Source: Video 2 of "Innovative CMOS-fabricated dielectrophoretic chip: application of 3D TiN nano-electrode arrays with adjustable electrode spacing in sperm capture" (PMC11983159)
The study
The authors place diluted Landrace boar semen on a chip of titanium nitride nano-electrodes, apply an alternating voltage to generate dielectrophoretic (DEP) force, and test how voltage, frequency and electrode spacing affect sperm capture.

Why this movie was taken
To view sperm behaviour with a chosen electrode combination. The title card reads: sperm in DEP buffer, C1+W1 (inner electrode Central 1 with outer electrode Window 1; movable space 3.8 µm), 3 MHz, 9 Vpp, playback 2X. Sperm are unlabelled, viewed by light microscopy against the patterned chip; colours are not fluorescent markers. A control unit is a 7 × 7 block of squares about 10 µm wide; the red dashed box appears to outline one, though this is not stated. A red arrow is added. "On" presumably means voltage applied. Scale bar 10 µm; no clock. Other settings may appear mid-movie.

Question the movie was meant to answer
How do sperm move on the chip with this electrode combination when the field is applied?

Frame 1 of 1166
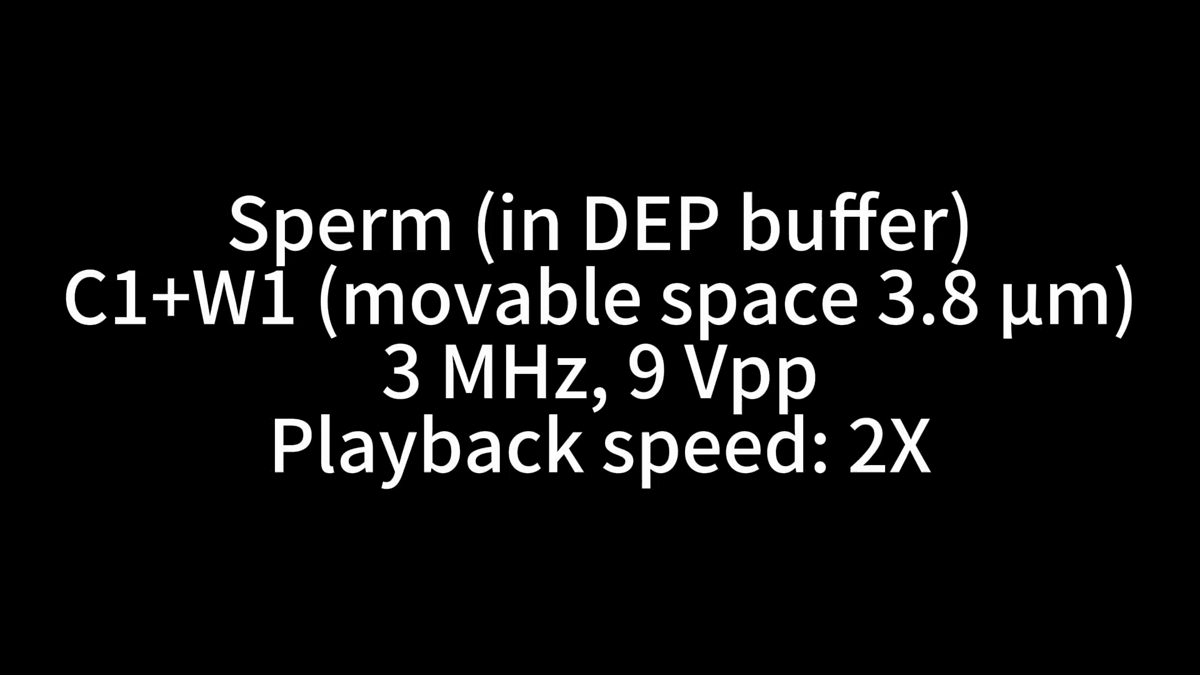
The system is boar sperm, each an almost cytoplasm-free cell built to carry DNA, meeting an electric field patterned on the scale of its own head. A boar sperm has a flat, paddle-shaped head, about 7.6 µm long and 3.8 µm wide when unstained (PMC6433247), packed with condensed chromatin, then a midpiece wrapped in mitochondria and a flagellum that brings total length to around 50 µm. Dynein motors, burning ATP, slide the axonemal microtubules to bend the tail and push the cell forward.

The field adds a second force. The plasma membrane is a thin insulator around a conductive interior, but at megahertz frequencies current couples through it and the interior polarises. If the cell is then more polarisable than the buffer, it should be drawn toward strong field at electrode edges; otherwise it is pushed away. On an earlier chip from this group, boar sperm in a low-conductivity buffer moved toward the electrodes at 3 MHz, and about 39% were counted as captured at 9 Vpp (PMC11473421). The 3.8 µm movable space is about the width of a head and half its length, so a whole sperm cannot fit within it.

The experiment asks whether 3 MHz and 9 Vpp can redirect or hold sperm against swimming, drift and surface adhesion. For now only the title card is shown, so the cells' motility, viability and response remain unknown; playback at 2X will double apparent speeds.

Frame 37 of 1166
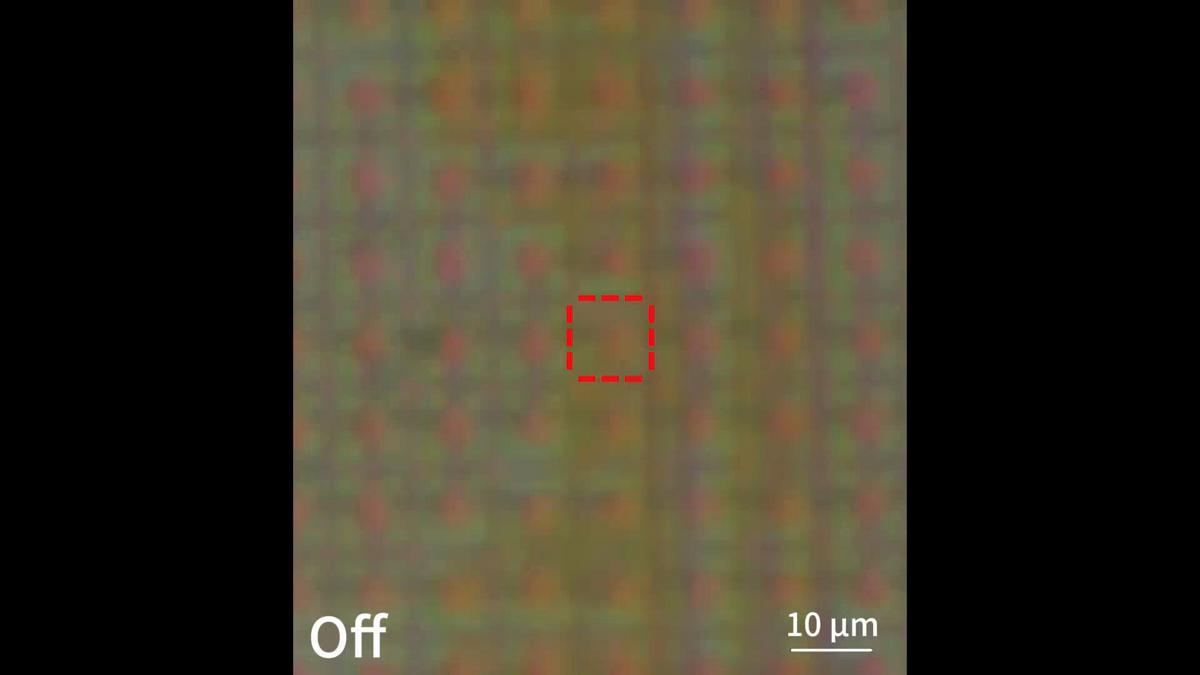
With the voltage off ("Off" label), sperm over the chip are governed only by their own flagellar beat, fluid drift, settling and adhesion to the surface. This is the baseline against which a dielectrophoretic pull must be judged.

At least one sperm, and probably two, are already moving a few squares from the boxed one. They are faint, broad smudges, but they change place between the first views of the chip, which the fixed pattern cannot do. Their blur suggests that they swim somewhat above the plane in focus, where a field confined near the electrodes would be weak. Tails are not resolved: the flagellum is well under a micrometre wide over most of its length and is easily lost against this patterned chip.

The scale bar puts the dashed box at just under 11 µm across, one square. An unstained boar sperm head would span about 70% of it, while the whole cell would stretch across about five squares, so even a cell held by its head could keep its tail free over neighbouring squares.

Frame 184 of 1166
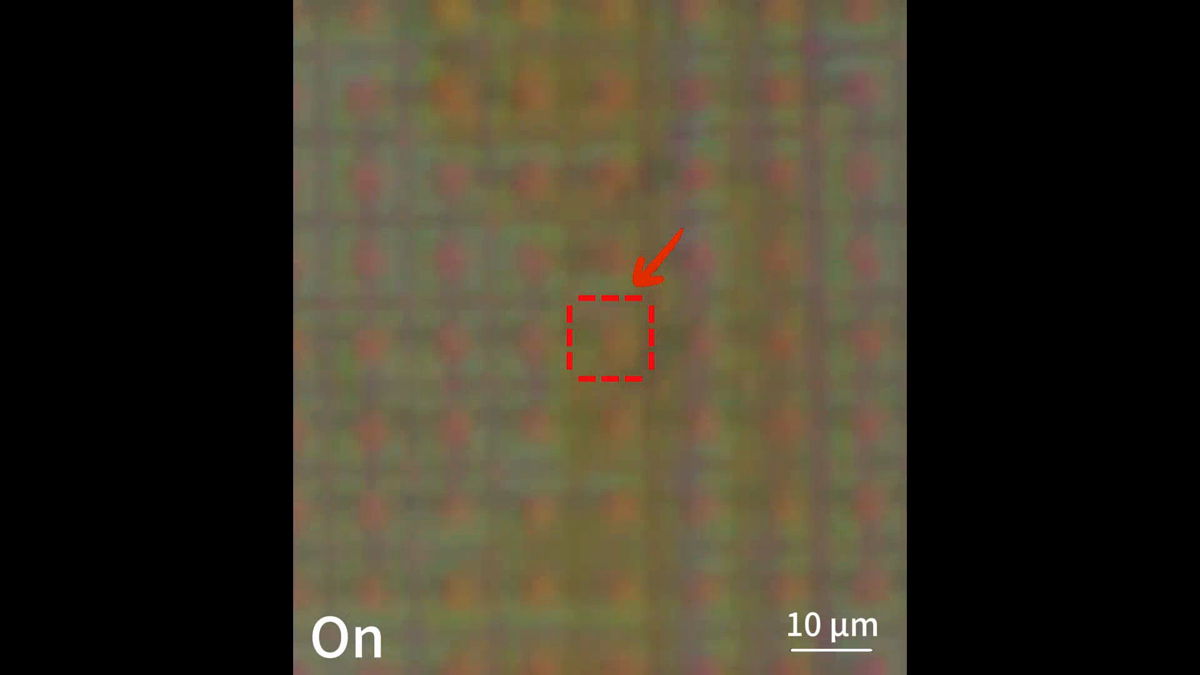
A sperm is now staying around the boxed square with the voltage on, moving constantly but not leaving, as a loosely captured cell with a beating flagellum would. While the voltage was still off, two faint sperm were already passing beside the box. Soon after switch-on at about frame 55, one head comes to its edge, and from about frame 65 a head can be followed there almost continuously. It never strays more than about 18 µm from the box centre: it works along one side, below, through the square, over the opposite edge and back across it. Its path is irregular rather than one fixed circle, and its head keeps turning and changing contrast, so it is not pinned flat.

Other sperm are not kept. A fainter one comes within about two squares of the box around frames 145–165 and carries on past, while others cross farther away. Some selective hold therefore acts on the first cell. Dielectrophoretic attraction to the closely spaced electrodes is a good candidate, because such force is strong but short-ranged and a higher-swimming cell would escape it. A transient surface attachment remains possible, and the sperm was near the box before switch-on, so this run does not prove that the field brought it there.

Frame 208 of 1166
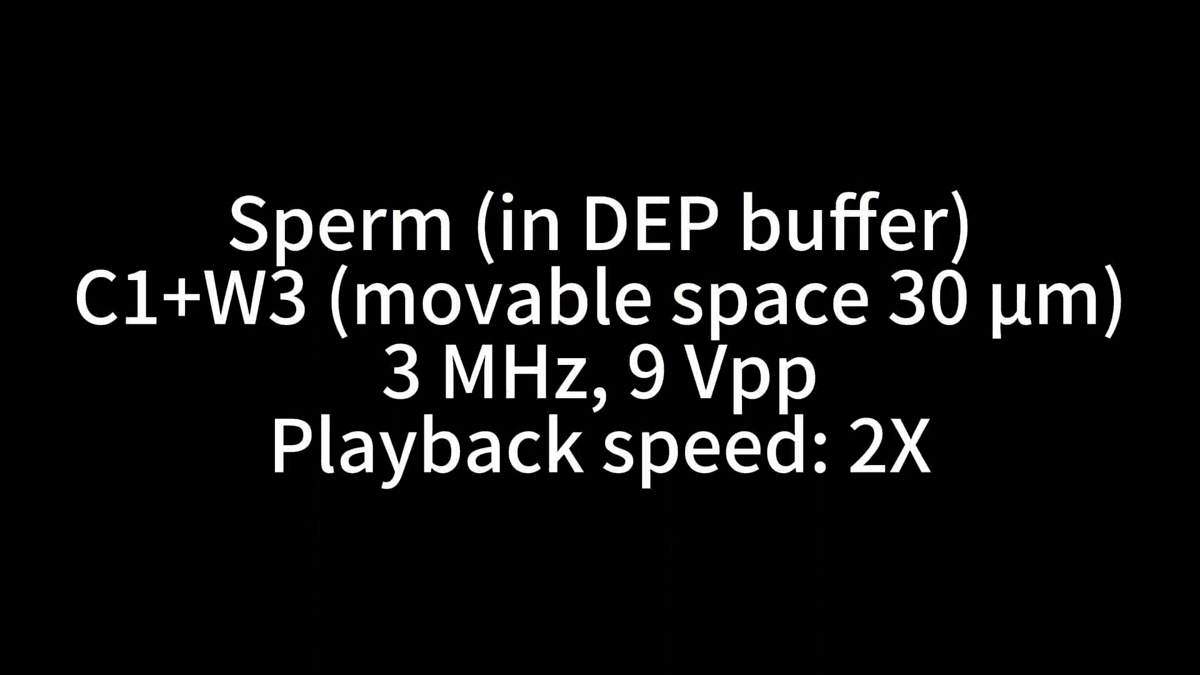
The sperm held around the boxed square loses its place with the field still on, so the hold is reversible and not strong enough to keep it. A second sperm swims in and reaches the box at about frame 189. The two heads overlap for a few frames, and then two heads move off the same side, one or both more than 25 µm away by frame 203. The box is left empty. The newcomer may have knocked the held cell loose or tethered to it briefly, since sperm of other mammals do attach to one another for short times (PMC4354980). The timing fits, but a spontaneous escape at the same moment cannot be excluded, and after the overlap it is unclear which head is which. The stay lasted roughly 120–130 frames, far longer than a passing sperm needs to cross the same area.

The experiment now moves to C1+W3 at the same frequency and voltage, with 30 µm of movable space. A head now fits with room to turn, though a straight 50 µm cell does not. A wider separation between the central electrode and the outer window lowers the average field but should extend its reach, so the pull is probably gentler yet felt farther out.

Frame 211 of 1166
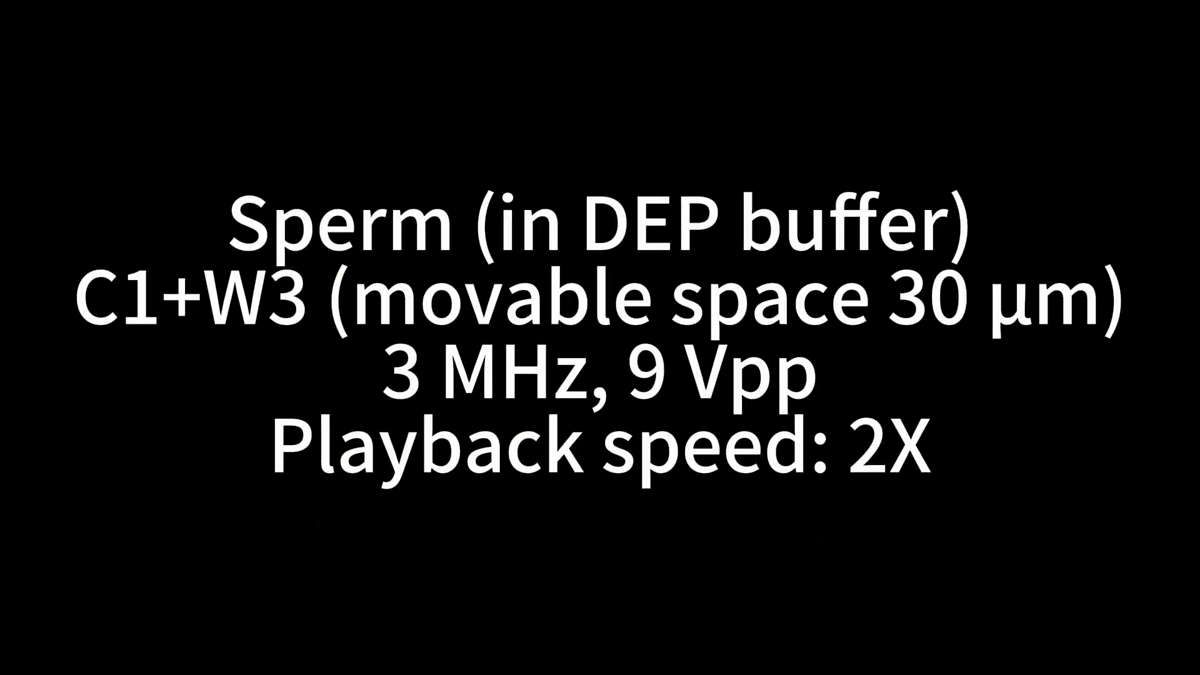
No sperm are in view here: the C1+W3 title card is simply held, so the cells' response to the wider spacing is still unknown. Buffer, frequency and voltage match the first run. A sperm's membrane and interior should therefore polarise much as before, and the main intended difference is the shape of the field around the cell. Time on the chip could also matter, because sperm generally tire or stick to surfaces, and the card does not say whether these are the same cells.

Real capture would show as a head that slows, stays at an electrode edge while its tail keeps beating, and ideally swims off once the voltage is removed. A head that stays put without the field would point to adhesion instead.

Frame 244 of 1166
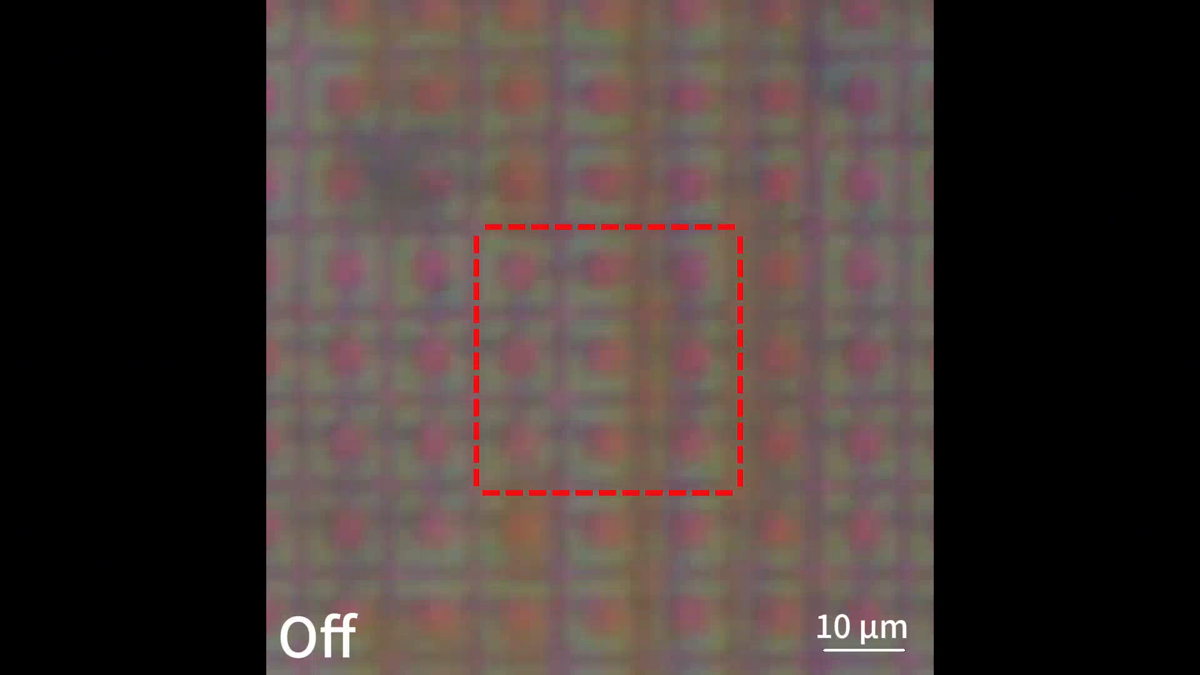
With the voltage off again, the sperm are back under their own propulsion, drift and surface contact, giving a baseline for the wider spacing. A dark, blurred body roughly 12 µm across lies about one square outside a corner of the dashed box. It is larger and softer than a focused head, so it is probably a sperm, or a small clump, out of focus above the chip. With no tail resolved and so short a view, motility cannot be judged. No sperm is evident inside the box.

The box now spans three by three squares, about 33 µm, matching the stated 30 µm movable space, so it probably marks the zone bounded by the outer window electrode, with the central electrode in its middle. A head could cross this zone freely, while a straight 50 µm cell would still project beyond it, so thrust from a tail outside could oppose a pull on the head.

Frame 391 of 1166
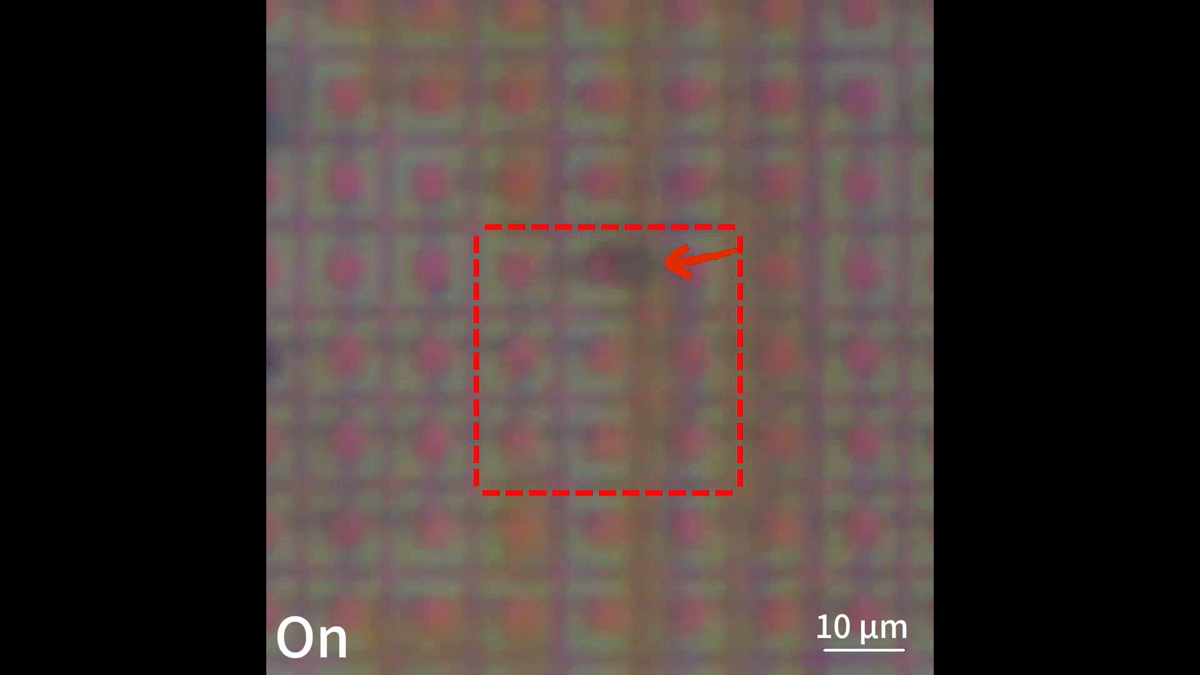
With the field on, a sperm swims in from outside, crosses the electrode-bounded zone and then stops at its far boundary. This is the clearest change from travelling to lingering so far. Its head appears beyond one corner at about frame 305, slips inside by about frame 321, and reaches the opposite edge at about frame 337, covering roughly 50 µm in 30 frames. It then stays there. It hovers up to about 6 µm outside the edge until about frame 369, then shifts just inside and turns in place in the outer row of squares, about 12 µm from the centre.

The head alternates between long and compact, dark and faint, as expected when a flat head rolls or tilts on a beating flagellum. Its approach looks like ordinary swimming, so the field need not have drawn it in. The abrupt loss of progress beside the outer electrode is what a local dielectrophoretic hold should produce, though contact with the surface there could stop a sperm too.

Other cells do not converge. The blurred body near the opposite side drifts slowly outward through switch-on, which argues against a fixed deposit, and dark bodies at the edge of view come and go. Any attraction is therefore local.

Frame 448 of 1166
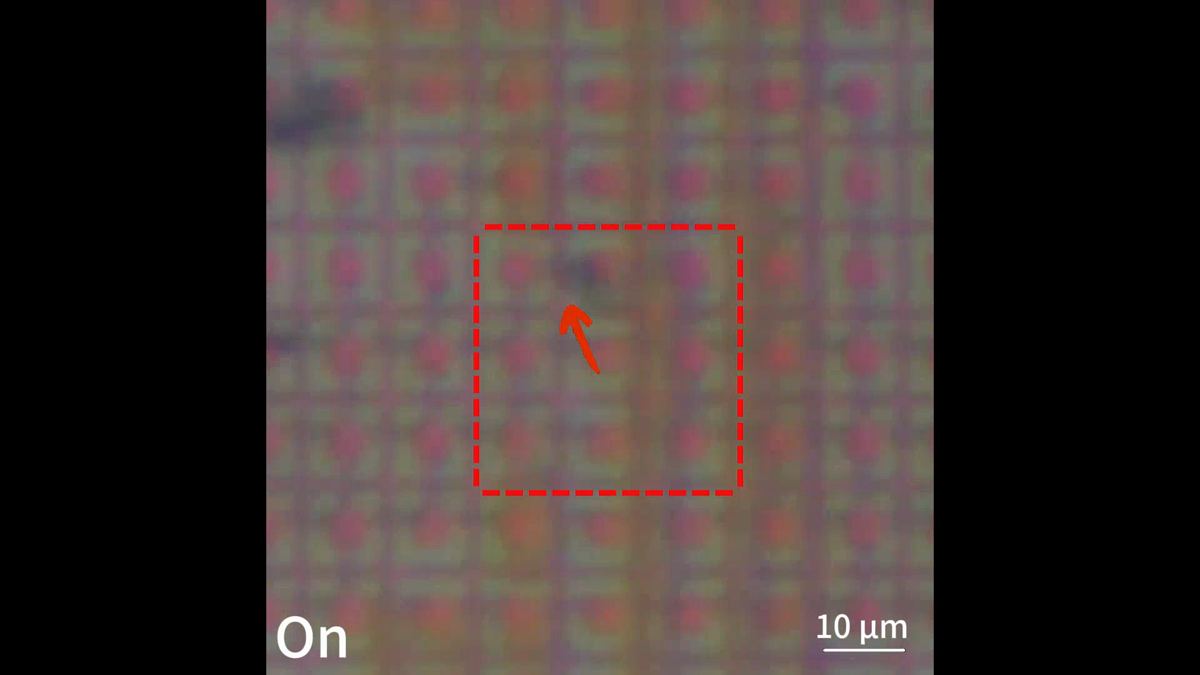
The sperm that crossed the electrode-bounded zone is still held at its far side, which makes it the best candidate for capture so far. It has now spent more than 100 frames beside that boundary, although it had crossed the whole zone in about 30. Within the outer row of squares its head centre wanders only a few micrometres, while its posture changes all the time: it lies along the row, tilts, turns almost across the row, and shortens to a compact spot as its contrast rises and falls. A head that swivels without travelling suggests a loosely tethered cell, with the flagellum rocking and rolling it; a short stretch behind the head is sometimes visible, but the beating tail is not resolved.

A dielectrophoretic pull toward a nearby electrode could balance that thrust. In earlier work on a related chip, sperm were described as caught by the head while the tail fluttered (PMC11473421). The turning suggests the field neither pins the head flat nor locks its long axis in line. Partial adhesion would look much the same, because tethered sperm in other species also spin in place (PMC4354980), so the test is whether the cell leaves when the voltage goes off.

Meanwhile other dark bodies linger well outside the zone without approaching it, so any attraction still looks local.

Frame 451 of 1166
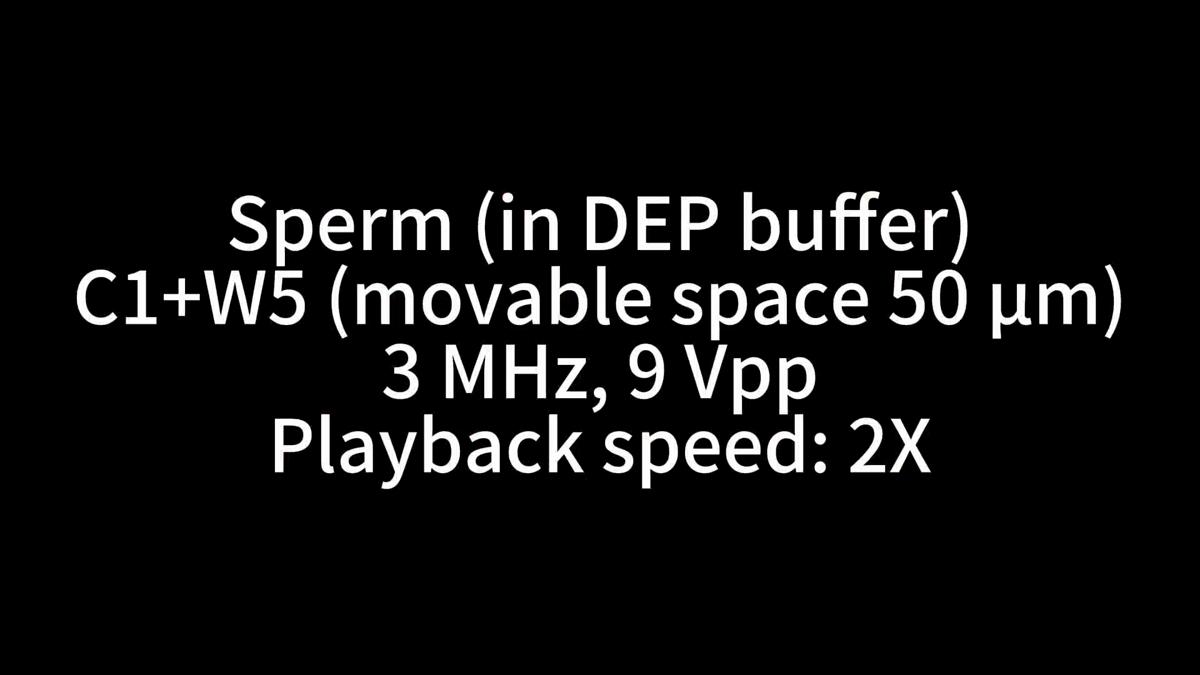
The candidate captured sperm was still in the outer row of the electrode-bounded zone when the C1+W3 run ended with the field on. No release after switch-off was shown, so dielectrophoretic holding and partial adhesion remain unresolved for that cell.

The experiment now moves to C1+W5, with 50 µm of movable space at the same frequency and voltage; only the title card is shown, so the sperm's response is unknown. The space now roughly equals a boar sperm's full length, so a whole cell could just lie within it, head and beating tail together.

If the movable space is the width enclosed around a central electrode, the separation between centre and window grows in about the same proportion, lowering the average field by about 40%. Because dielectrophoretic force depends on the gradient of the field squared, the pull between the electrodes should weaken more than that, while flagellar thrust should not change with spacing. If swimming dominates, cells should cross the zone freely and pause, if at all, near the outer boundary or the central electrode.

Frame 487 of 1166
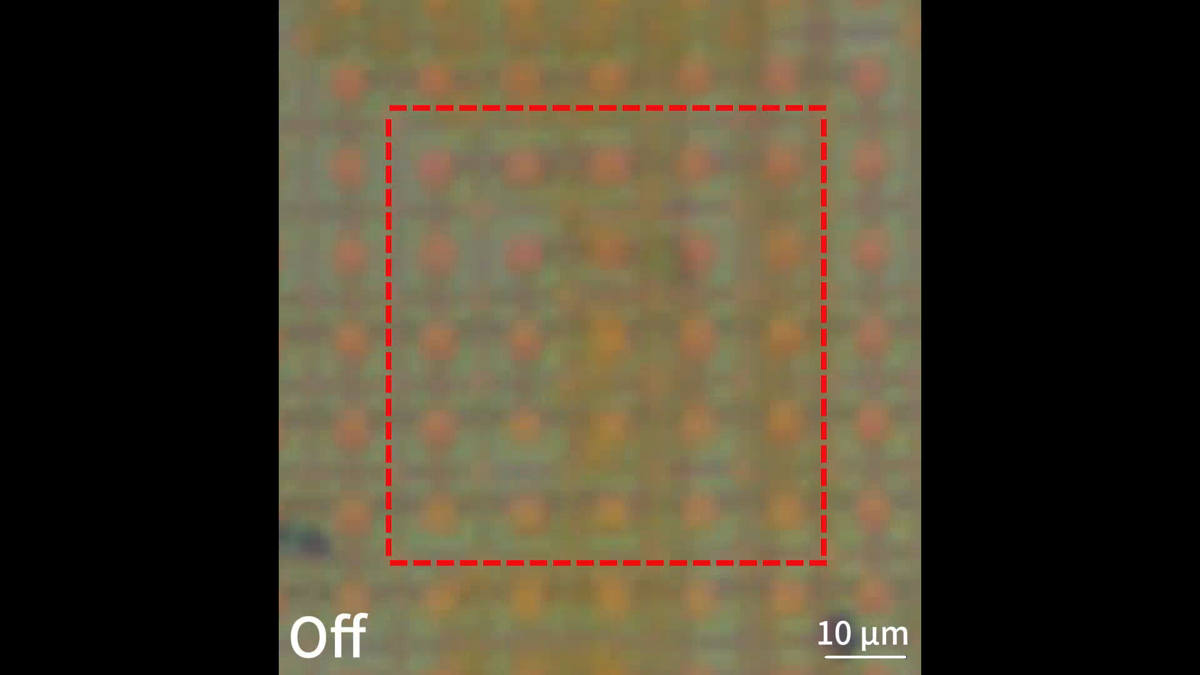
With the field off, two sperm are in view and both are free of any dielectrophoretic pull. One lies about 10 µm outside the electrode-bounded zone, near a corner. Its dark, tapered body shows about 7 µm of length at the edge of the view, close to one head length, so it is a head seen largely in full or slightly cut off.

The second, much fainter, lies well inside the zone about 11 µm from the centre, with a thin trail behind its head that is probably midpiece or tail. A sperm can therefore already be inside before the voltage is applied, so finding one there later will not by itself show that the field brought it in. So short a view cannot tell swimming from resting on the chip.

The candidate captured cell from C1+W3 cannot be recognised, but the cut between runs hides when or how it left, so this is not a release test. The zone now spans five by five squares, about 55 µm. The outer sperm would have to move inward by more than its own head length to enter, and the paths of both cells after switch-on will be informative.

